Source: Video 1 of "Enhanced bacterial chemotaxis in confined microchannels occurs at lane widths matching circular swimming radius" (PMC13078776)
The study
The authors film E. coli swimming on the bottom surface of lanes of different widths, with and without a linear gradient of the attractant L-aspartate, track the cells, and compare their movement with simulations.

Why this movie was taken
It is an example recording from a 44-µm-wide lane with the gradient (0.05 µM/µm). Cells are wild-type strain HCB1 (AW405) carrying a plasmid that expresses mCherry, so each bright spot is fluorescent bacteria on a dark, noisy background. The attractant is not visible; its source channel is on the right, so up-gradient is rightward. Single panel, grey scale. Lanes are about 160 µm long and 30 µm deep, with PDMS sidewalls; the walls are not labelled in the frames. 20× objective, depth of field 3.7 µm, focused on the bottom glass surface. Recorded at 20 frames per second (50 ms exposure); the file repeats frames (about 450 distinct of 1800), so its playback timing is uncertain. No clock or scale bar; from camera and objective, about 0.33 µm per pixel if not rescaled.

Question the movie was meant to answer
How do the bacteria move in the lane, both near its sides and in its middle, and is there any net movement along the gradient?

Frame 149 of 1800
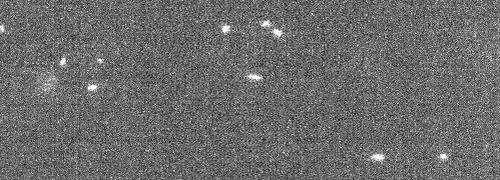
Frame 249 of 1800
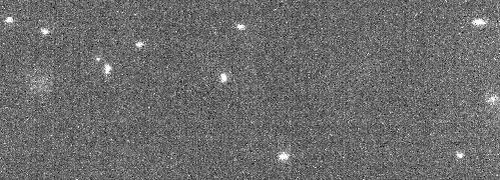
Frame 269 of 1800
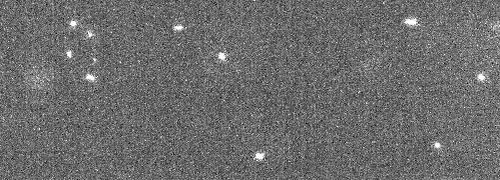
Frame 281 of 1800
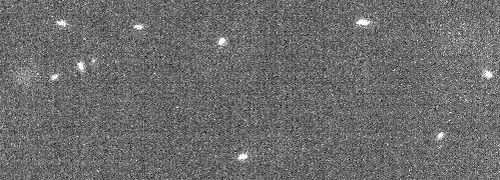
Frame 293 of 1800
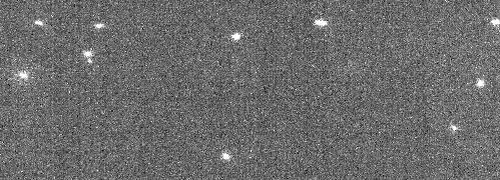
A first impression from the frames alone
Ratio of lane width to turning radius may decide whether a cell leaving a wall keeps its direction, reverses, or loops back. Seen: several outcomes of leaving a left-hand wall occur. The leader at 149-249 arcs across and meets the opposite side reversed, again with the wall on its left. Three of its positions give a radius near 22 µm at the assumed scale, about half the lane. Cells on loops about 30 µm wide return to the wall they left (1591-1745 is another return). A nearly straight crosser (by 861) reaches the opposite side still going the same way, now with the wall on its right. Inference from geometry: a clockwise circle of radius R leaving tangentially meets the far wall before a quarter turn if width is below R (direction kept, stable wall gained), after it if width is between R and 2R (reversed, unstable wall), and never if width exceeds 2R. A 44-µm lane would then favour reversal and futile loops, while narrower lanes would convert wrong-wall swimmers into right-wall swimmers without losing up-gradient progress.

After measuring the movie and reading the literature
Tight-turning bacteria return to the wall they left
In one 44-µm lane, the 5 ordinary swimmers' paths that curled back to the side wall they had left were turning tightly from the start and the 7 that reached the far wall were turning widely, but whether lane width changes this was not tested, and that width relative to turning circle matters is already the source paper's main point.

What could not be tested comes first. The claim is about lane width, but the movies show one width, always with aspartate, in cells that tumble. Video 2 is an excerpt of the same recording. Width, gradient and tumbling are therefore untested here.

E. coli near glass swim in clockwise circles, so a cell with a side wall on its left tends to peel off. I tracked the movie using the wall lines as a 44-µm ruler and scored 16 such departures: 9 loop back, 4 cross and reverse, 3 cross and keep direction. The leader behaves as described, with R 27-29 µm rather than 22. The direct crosser at 861 is a mistake: both candidates enter from the ends of the field.

Among ordinary swimmers, radius over the first 18 µm of path separates all 5 loops (9-11 µm) from all 7 crossings (24-115 µm; p=0.0025, some events from the same cell). Whole-path fits agree but are partly tautological. Radius does not separate keep from reverse (p=0.4). Departure angle may (10-30 against 35-67 degrees, 3 vs 4, p=0.057, chosen after the fact), as geometry would allow.

Several measurements go against a clean circle rule. Early and fitted radii disagree two- to threefold in 3 of 7 crossings; the fitted radius predicts only 8 of 12 outcomes, though net-turn radius gives 11 and early radius 10. At least three cells cross from a wall on their right, nearly straight or turning the other way. One cell held a left-hand wall for about 117 µm.

As a proxy for narrow lanes, I asked which way departing cells were heading on first reaching a given depth: 17 of 19 kept heading at 8 µm, 5 of 14 at 40 µm. Any clockwise turning gives such a fall, and no wall stood there. In the paper's real 6-µm lane, drift drops below that at 8 µm.

The source paper owns the main idea. Its title states it, Figure 6 uses the same thresholds, Figure 4C shows right-wall enrichment at 8 µm, and Appendix 1 says left-wall up-gradient cells escape through circular swimming. Its broad radius histogram explains the mixture of loops and crossings. Return loops are also described by Tokarova et al.. Left as new are a small tally of wall leavers and a tentative role for departure angle. Four figure supplements were read only as captions.

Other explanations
1. Departure angle or tumbles set the outcome. For keep vs reverse (3 vs 4) angle separates and radius does not, about 50% that angle is the main variable. For loop vs cross it fails: loops left at 23-68 deg, crossings at 10-67 deg. Tumbles were not scored separately, so they remain open, above all for the non-circular crossings.
2. Tautology: a fitted circle reaching 44 µm must have R>22. True of whole-path fits; the early-path test escapes most of it, though completed paths had to stay in focus.
3. Optical effect: cells leaving the 3.7-µm focal depth, or identity swaps with the stuck spot near x=100. Swaps occurred in 2 of 5 ordinary loops (757, 904) and were resolved by position lists; the other 3 do not depend on them. About 5%.
4. Cells differ in height above the glass or drift off it, so wide, straight paths are weakly surface-bound rather than wide circles. Fits the non-circular and counter-turning crossers. Height was not measured; about 35% as a contributor.
5. Far-wall deflection. Loops stay 20 µm or more from it; possible for the last micrometres of crossings.
6. 'Left-hand wall is unstable' is overstated: one cell held one for about 117 µm (frames 466-571), and the paper's dwell times agree only partly (LSW-UG 1.3 s, but RSW-DG 1.75 vs LSW-DG 1.87 s).

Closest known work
Nearest: PMC13078776 (opened; the source paper). Same: clockwise circles, thresholds w=r and 2r, narrow lanes enriching right-wall up-gradient swimmers. Differs: uniform starts and first collision only. Left as new: a small tally of wall leavers (9 loop, 4 reverse, 3 keep, of 16) and a tentative role for departure angle.

PMC8092623 (opened passages; Tokarova 2021): E. coli and others move along walls and, when detached, make circular motions until again attaching. Same: return loops. Differs: no width/radius rule seen, no gradient.

PMC7214458 (opened one passage; Vizsnyiczai 2020): in large channels bacteria crash onto walls; below a threshold cross-section they swim along the axis. Different mechanism.

PMC6336149 (opened passages): ideal circle swimmers among obstacles; transport depends on obstacle density and orbit radius. No lanes.

Not opened: PMC12442700, PMC4876399. DiLuzio 2005 is cited by the paper and was not read. The search covered open papers only.

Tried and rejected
- Video 2 as an independent repeat: same recording.
- The 861 crosser as a wall departure: both candidates enter from the field's ends.
- Whole-path circle fits as evidence: tautological, and only 8/12 correct on three-way outcome; early-path radius used instead.
- Radius as the keep/reverse switch: not supported (p=0.4, 3 vs 4). Cell 20 (R 39-58, 46 deg) reversed; cells near R 40 at shallow angle kept direction.
- Constant curvature for crossings: not supported, early and fitted radii disagree by 2-3 fold in 3 of 7.
- Five departures lost to focus, field edge or movie end: unscored. Events 71 (near-perpendicular arrival) and 52 (departure outside the field) left out of the outcome tests, though both are in the virtual-depth proxy; results without them are given.

